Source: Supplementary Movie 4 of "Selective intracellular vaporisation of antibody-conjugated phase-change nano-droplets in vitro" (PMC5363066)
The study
The authors make phase-change nano-droplets (PCNDs), which have a liquid perfluorocarbon core and a phospholipid shell and are designed to turn from liquid to gas under ultrasound. They attach 9E5, an antibody against epiregulin, and test the droplets with ultrasound on cultured human cancer cells.

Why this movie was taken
It is part of the high-speed imaging of droplet-treated cells during ultrasound. The cells are DLD1 (human colonic adenocarcinoma, high epiregulin), treated with 9E5-conjugated PCNDs in a glass-bottomed dish. It is a single greyscale view in transmitted light through a 60x oil objective; no fluorescent marker is shown, and the paper says droplet positions cannot be determined in this imaging. The ultrasound pulse is 100 cycles at 4 MHz (25 µs), peak negative pressure 1.5 MPa. The label gives 1 million frames per second (1 µs per frame); exposure was 0.5 µs. The clock is in µs; its zero relative to the arrival of the ultrasound is not stated. Scale bar 50 µm. A text card covers part of the opening view.

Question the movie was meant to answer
What, if anything, happens to droplet-treated cells and their surroundings during ultrasound exposure, when, and where?

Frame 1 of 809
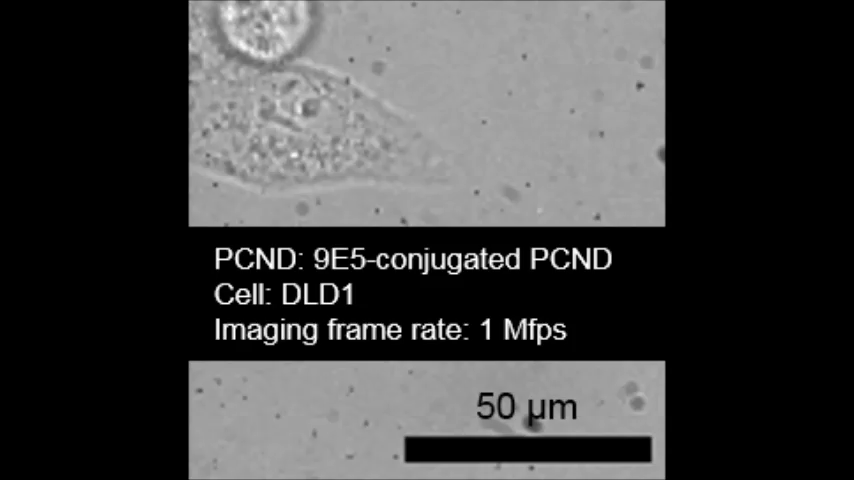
A spread DLD1 colon carcinoma cell lies flat on the glass, intact and at rest. Its nucleus with a dark nucleolus, its granule- and vesicle-packed cytoplasm and a thin, nearly organelle-free margin tapering onto bare glass are all resolved. A rounded cell, about 20 µm across, abuts it; it could be mitotic, loosely attached or dying, and one frame cannot decide.

DLD1 cells make epiregulin, an EGFR-family ligand produced as a membrane-anchored precursor, so 9E5 should hold droplets at their surface, and some may be internalised. Each droplet is perfluorocarbon kept liquid inside its phospholipid shell until the low-pressure phase of ultrasound nucleates vapour. The resulting bubble can expand, oscillate and collapse, and nearby membrane and cytoskeleton would feel the shear and jetting. The experiment asks whether this happens during a 25 µs pulse, and whether it happens at the cell or in the medium. That is far too fast for signalling or active contraction, so any abrupt change should be mechanical.

No expanded bubble or torn cell edge is evident in the uncovered area, consistent with a state before ultrasound acts. The specks scattered over the cell-free glass may be debris, droplet aggregates or dirt in the optics; they cannot be read as droplet positions.

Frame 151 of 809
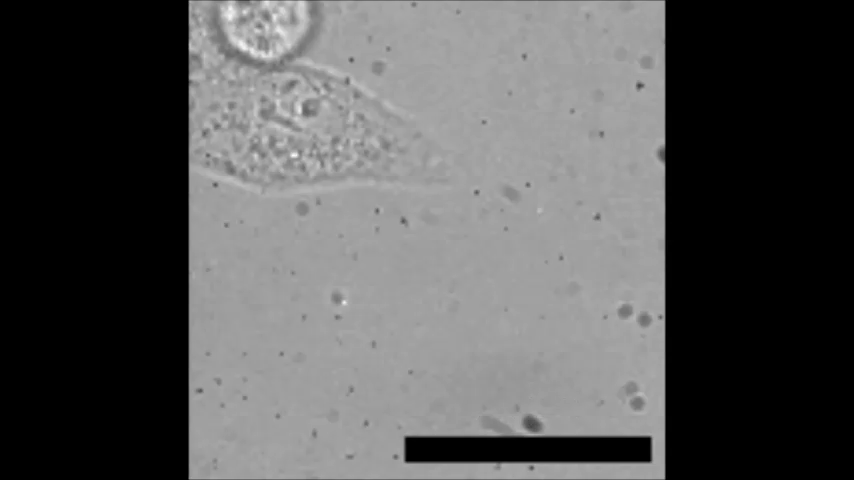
The DLD1 cell has not responded yet. Its nucleus and nucleolus, cytoplasmic granules, thin margin and contact with the rounded neighbour all match the opening view, so no membrane displacement, bleb or tear is visible. With the text card gone, the cell-free glass between them and the scale bar also shows no clearly expanding bubble. It does hold more specks and some round, soft-edged bodies about 3 µm across. These look like out-of-focus debris or dirt, though small pre-existing bubbles cannot be excluded.

This is the same exposure as the opening view, held still while the title was shown, so no experimental time has passed. Any droplets present have not been activated in it, and the frame count cannot be read as elapsed exposure.

A held image says nothing about viability or binding. Vesicle transport runs at about a micrometre per second, and even a free submicrometre droplet would diffuse only a few nanometres in 10 µs, so on this clock a living cell would look just as still. This is the baseline for judging later mechanical change.

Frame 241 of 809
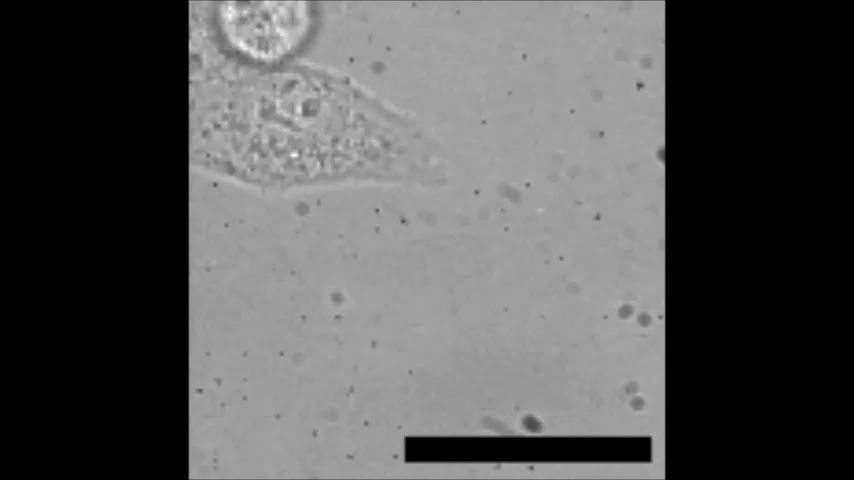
The DLD1 cell and its rounded neighbour are still at rest, with no sign that droplets have vaporised. The nucleus, granules, thin margin and cell contact keep their positions, and no bubble grows at the membrane or over the bare glass. The round bodies in the medium also stay put and do not swell, which argues against their being activated droplets, though not against small pre-existing bubbles. A bright pinpoint under 1 µm wide over bare glass is present at −4 µs and gone at −3 µs; with nothing else responding, such lone single-exposure points need not be gas and may come from the camera.

The on-screen clock has run from −4 to −1 µs, each exposure being held for about 30 movie frames, so only 3 µs have passed.

The negative times suggest a pre-exposure baseline, but the zero is undefined. Sound covers about 1.5 mm per microsecond in water, so a pulse would reach cells and medium almost together. Any difference in where bubbles appear would then probably reflect local nucleation, not arrival time.

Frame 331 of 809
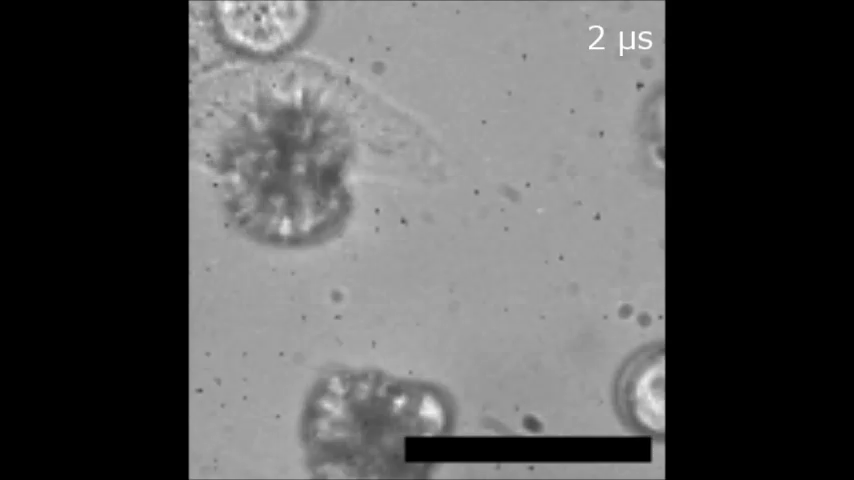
Ultrasound has now set off cavitation both at the DLD1 cell and in the medium. At 0 µs nothing had changed. By 1 µs a bright spot 2–4 µm across had appeared over the granular cytoplasm, centred within about 1 µm of a small bright granule, and the nucleolus had already shifted about half a micrometre away from it. Another spot, blurred and so probably at a different depth, lay over bare glass. By 2 µs each is a bubble mass about 30 µm across, with two more at the field edge. The lobed, streaked interior suggests clustered bubbles or an unstable gas surface.

The wall moves outward at about 13 m/s, plausible for inertial growth at 1.5 MPa; four acoustic cycles pass per microsecond. Droplet vaporisation is the likely trigger, but the movie cannot separate it from other gas nuclei, nor tell whether the bubble began inside, on or beneath the cell.

The bubble hides or displaces the nucleus and pushes the rounded neighbour outward by 1–2 µm, while the tapering tip stays in place. Rupture cannot be judged yet. Several round bodies in the medium remain unswollen, so they are probably not gas.

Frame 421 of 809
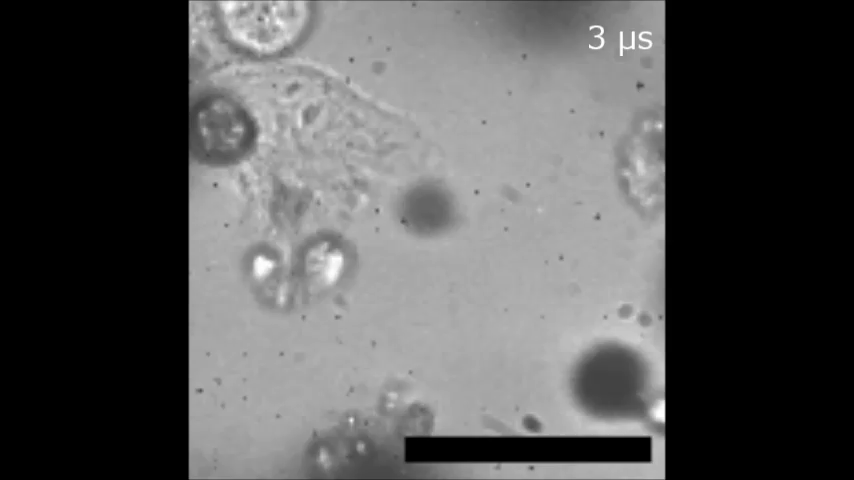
The large bubble on the DLD1 cell has collapsed or broken up within one recorded microsecond, leaving the cell body badly distorted. Of the smaller bubbles that replace it, about 9–14 µm across, one lies over the cell body and a pair lies just beyond its former lower border. Another dark, defocused one lies near the tapering tip. The masses in the medium have changed too: one is now a dim cluster, and a dark out-of-focus body about 15 µm across stands where another lay, so breakup is not confined to the cell. Four pressure cycles fit between exposures, so fragments cannot be distinguished from newly nucleated bubbles.

The cytoplasm looks coarse and the smooth nuclear outline is no longer recognisable, though a dark body still sits at the nucleolus's place. Granular material and a dark, ragged strand extend roughly 10 µm past the old border toward the paired bubbles, implying about 10 m/s. Collapse flow or jetting probably pulled cell material outward. The border there can no longer be followed; it may be stretched out with that material or ruptured, and transmitted light cannot say which.

The opposite margin holds, and the rounded neighbour stays 1–2 µm out from its resting place, so distortion is strongest near the bubbles. Specks on the glass also stay put, so they are probably adherent or in the optics.

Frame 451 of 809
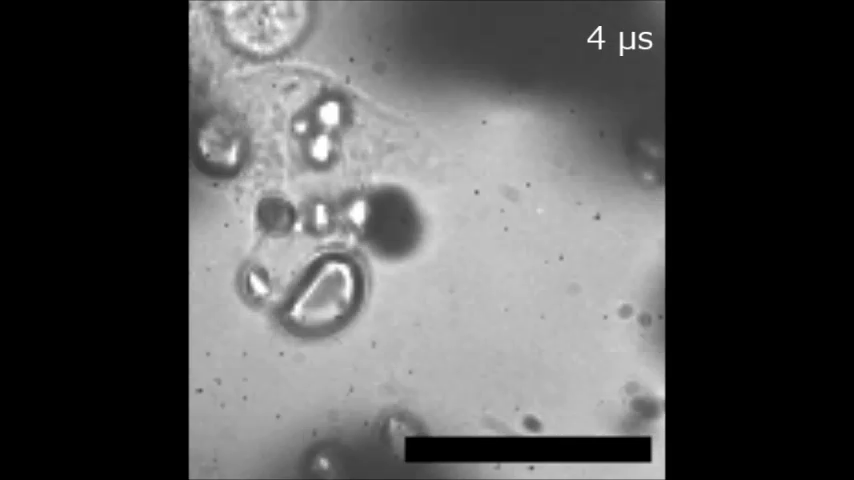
Cavitation is now concentrating on the distorted DLD1 cell while bubbles in the medium regroup. A cluster of three bright-centred bubbles, about 11 by 17 µm overall, has appeared over cytoplasm that was bubble-free 1 µs ago, and a row of bubbles lies just beyond the former lower border. These could be fragments regrown from the first collapse or newly vaporised droplets; depth and origin inside or outside the cell remain unresolved.

The dark bubble near the tapering tip seems to have shifted about 8 µm toward that row. Attraction between bubbles pulsating in the same field (secondary Bjerknes force) is a likely cause, though collapse and regrowth nearby would look the same. One of the paired bubbles has enlarged to an elongated, flat-sided body, probably by merging or deformation by neighbours.

The upper cell margin and rounded neighbour still hold, so the visible deformation remains local. In the medium, the large dark bubble has largely disappeared, while a broad shadow, probably out-of-focus gas, spreads over bare glass and hides the specks beneath it; those outside it stay put.

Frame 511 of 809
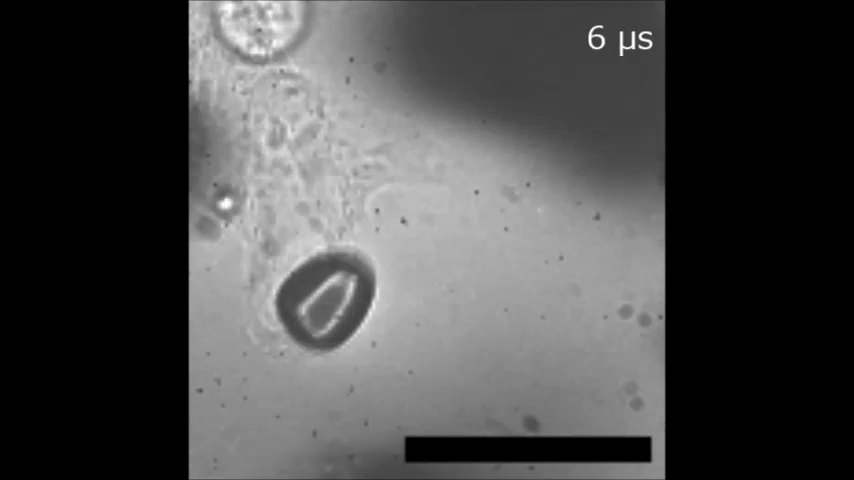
The DLD1 cell is being drawn out of shape as the many cavitation bubbles give way to one dominant bubble. By 5 µs the cluster over its cytoplasm has shrunk to remnants, and the large bubble beyond its former lower border is drawn to a point toward the shrinking dark one. By 6 µs the dark bubble is gone and the survivor is rounder, about 20 µm across. Mutual attraction followed by merging probably explains this, but collapse of the dark bubble between exposures would look similar.

The cytoplasm is now streaked lengthwise toward that bubble, with cell material trailing past the old border, consistent with drag by bubble flow. A dark body resembling the nucleolus lies 8–9 µm from where it was at 3 µs, so the cell interior was probably carried along, and pushed aside by the cluster. The outer part of the long upper margin cannot be followed at 6 µs, leaving an arc around the dense cell body. Toward the tip, however, a smooth edge runs on from the old lower border and curves down beside the displaced cytoplasm. This is probably the cell's own margin pulled into a new shape, so the cell is not visibly in pieces. Local rupture or permeability cannot be read from these images.

The rounded neighbour remains intact in outline, shifted by 1–2 µm, so the strong deformation is still local. The broad shadow over the medium persists.

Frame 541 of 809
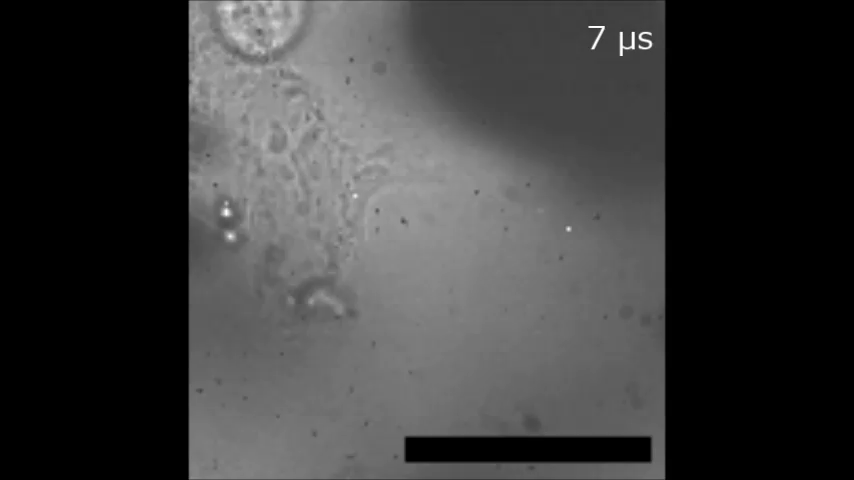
The dominant bubble beside the distorted DLD1 cell has collapsed. Within one microsecond the smooth 20 µm body has become a ragged crescent about 15 by 8 µm, so its edges retreated by some 6 µm, averaging at least 6 m/s. The crescent's hollow side faces away from the cell, which would fit the far wall folding inward and jetting toward the cell. No jet is resolved, though, and uneven fragmentation could leave the same shape.

Some cavitation continues: next to the small bubble just beyond the former lower border a second bright-centred one has appeared, a regrowing fragment or a new nucleus. Two isolated pinpoints, one near the curved cell edge and one over bare glass, are weaker evidence. They are under 1 µm wide, far smaller than the spot that preceded growth at 1 µs, and match one seen at −4 µs before anything responded, so they may not be gas at all.

The cytoplasm stays streaked, so the deformation outlasts the bubble that drove it. Displaced material still reaches more than 10 µm past the old border, and on the tip side it remains bounded by the smooth curved edge, while the outer upper margin is not visible in a field dimmed probably by out-of-focus gas. The rounded neighbour keeps its outline.

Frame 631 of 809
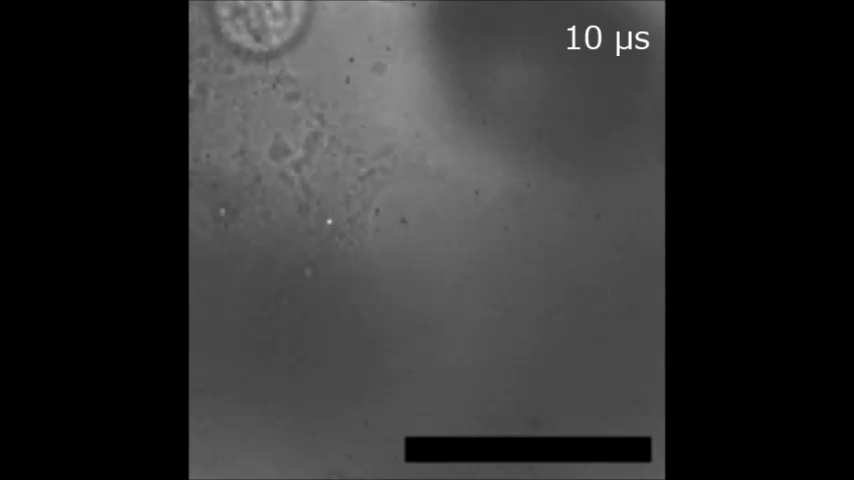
Cavitation beside the distorted DLD1 cell is dying down in the focal plane while gas seems to gather out of it. By 8 µs the crescent has broken down to two bubbles a few micrometres across beyond the former lower border. They shrink by 9 µs and only one faint remnant remains at 10 µs. The bright point over bare glass vanished within 1 µs, and the single new pinpoint over displaced cytoplasm at 10 µs is just as small, so neither is good evidence of fresh nucleation.

Meanwhile a broad, soft shadow spreads over the lower part of the cell and the glass, and the one in the medium softens and shifts its edge. These are probably bubbles above the focal plane, coalescing or moving, blocking transmitted light. If the pulse is still on, they may also shield the cell from sound; depleted nuclei would equally explain the decline.

The cytoplasm remains coarse and displaced, and the nucleolus-like body stays in its new position, so the cell has not sprung back. The smooth curved edge on the tip side is still traceable, while the outer upper margin is not seen. The lower part is too shadowed to say whether material was lost. The rounded neighbour stays intact in outline, now about 2 µm from its resting place.

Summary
DLD1 cells carry epiregulin, so 9E5 should hold perfluorocarbon droplets at or in them until low pressure turns the liquid into gas. From −4 to 0 µs the spread cell was at rest. At 1 µs a bright spot appeared over its granular cytoplasm and another over bare glass. By 2 µs each was a bubble mass about 30 µm across, too fast for anything but a mechanical process. The masses broke up by 3 µs, when cell material reached past the lower border toward a bubble pair. New or regrown bubbles appeared over the cell at 4 µs. By 6 µs one 20 µm bubble dominated and the cytoplasm was streaked toward it. That bubble collapsed by 7 µs, and by 10 µs only small remnants and broad shadows, probably gas above the focal plane, remained. The last exposure, at 50 µs, shows the field cleared of large bubbles. The cell is still in place and still largely bounded: its tip and a faint upper margin lie near where they began. Its lower border now sweeps inward from the tip to a strand of cell material reaching about 30 µm past the old border, its interior is coarse, and no smooth nuclear outline returns. The rounded neighbour kept its outline and lies about 4 µm from its starting place. Nothing is recorded between 10 and 50 µs.

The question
The movie answers this partly. It shows clearly that bubbles form during the ultrasound recording and that the spread cell is then mechanically deformed: it is intact at 0 µs, bubbles appear at 1–2 µs, distortion shows at 3 µs and grows to 6 µs, and a changed shape remains at 50 µs. Bubbles form both over the cell and in the medium, so cavitation is not restricted to the cell. Deformation is greatest beside the bubbles. The cell is not seen to break apart. Membrane rupture is possible but no permeability marker was used, and cells opened by ultrasound-driven bubbles can reseal and stay viable for a time (PMC7933147), so death cannot be inferred. The movie does not show whether bubbles started inside, on or above the cell, or that droplets seeded them. Nor does it show that 9E5 targeting or the droplets were needed, since neither this nor the paper's other ultrasound movie has an untreated control. In that second movie, also of a 9E5-droplet-treated DLD1 cell, bubbles again appear over cell and medium by 4 µs, and at 180 µs the cell has shortened from roughly 55 to 20 µm along its original long axis. Strong deformation therefore recurs, but its extent may differ between cells or with time.

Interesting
First, the rounded neighbour kept its outline, shifting 1–2 µm during cavitation, while the spread cell was drawn out of shape. Its cortex may be stiffer, as in mitotic cells (PMC7423972), it may have bound fewer droplets, or it may simply lie farther from the bubbles. The observation is firm and the cause open. Test: compare mitotic and spread cells at matched bubble distances, with a dye for membrane permeability.

Second, a dark body at the nucleolus's place is still there at 3 µs, and a similar one lies 8–9 µm away at 5–6 µs, about 5 µm nearer the dominant bubble, without springing back by 10 µs. Dense nuclear material may stay together while the surrounding cell shears. Bubbles hide it at 4 µs, so its identity is only moderately likely. Test: label nucleoli and the nuclear envelope, and image before and after a pulse.

Third, the bubble over the cell began within about 1 µm of a small bright granule. The paper's confocal movies show punctate signal, probably droplets, clustered within cell outlines, so nucleation from internalised droplets is plausible. The granule itself is unidentified and overlap through depth is equally possible, so confidence is low. Test: use fluorescent droplets with confocal imaging beforehand, and block endocytosis.

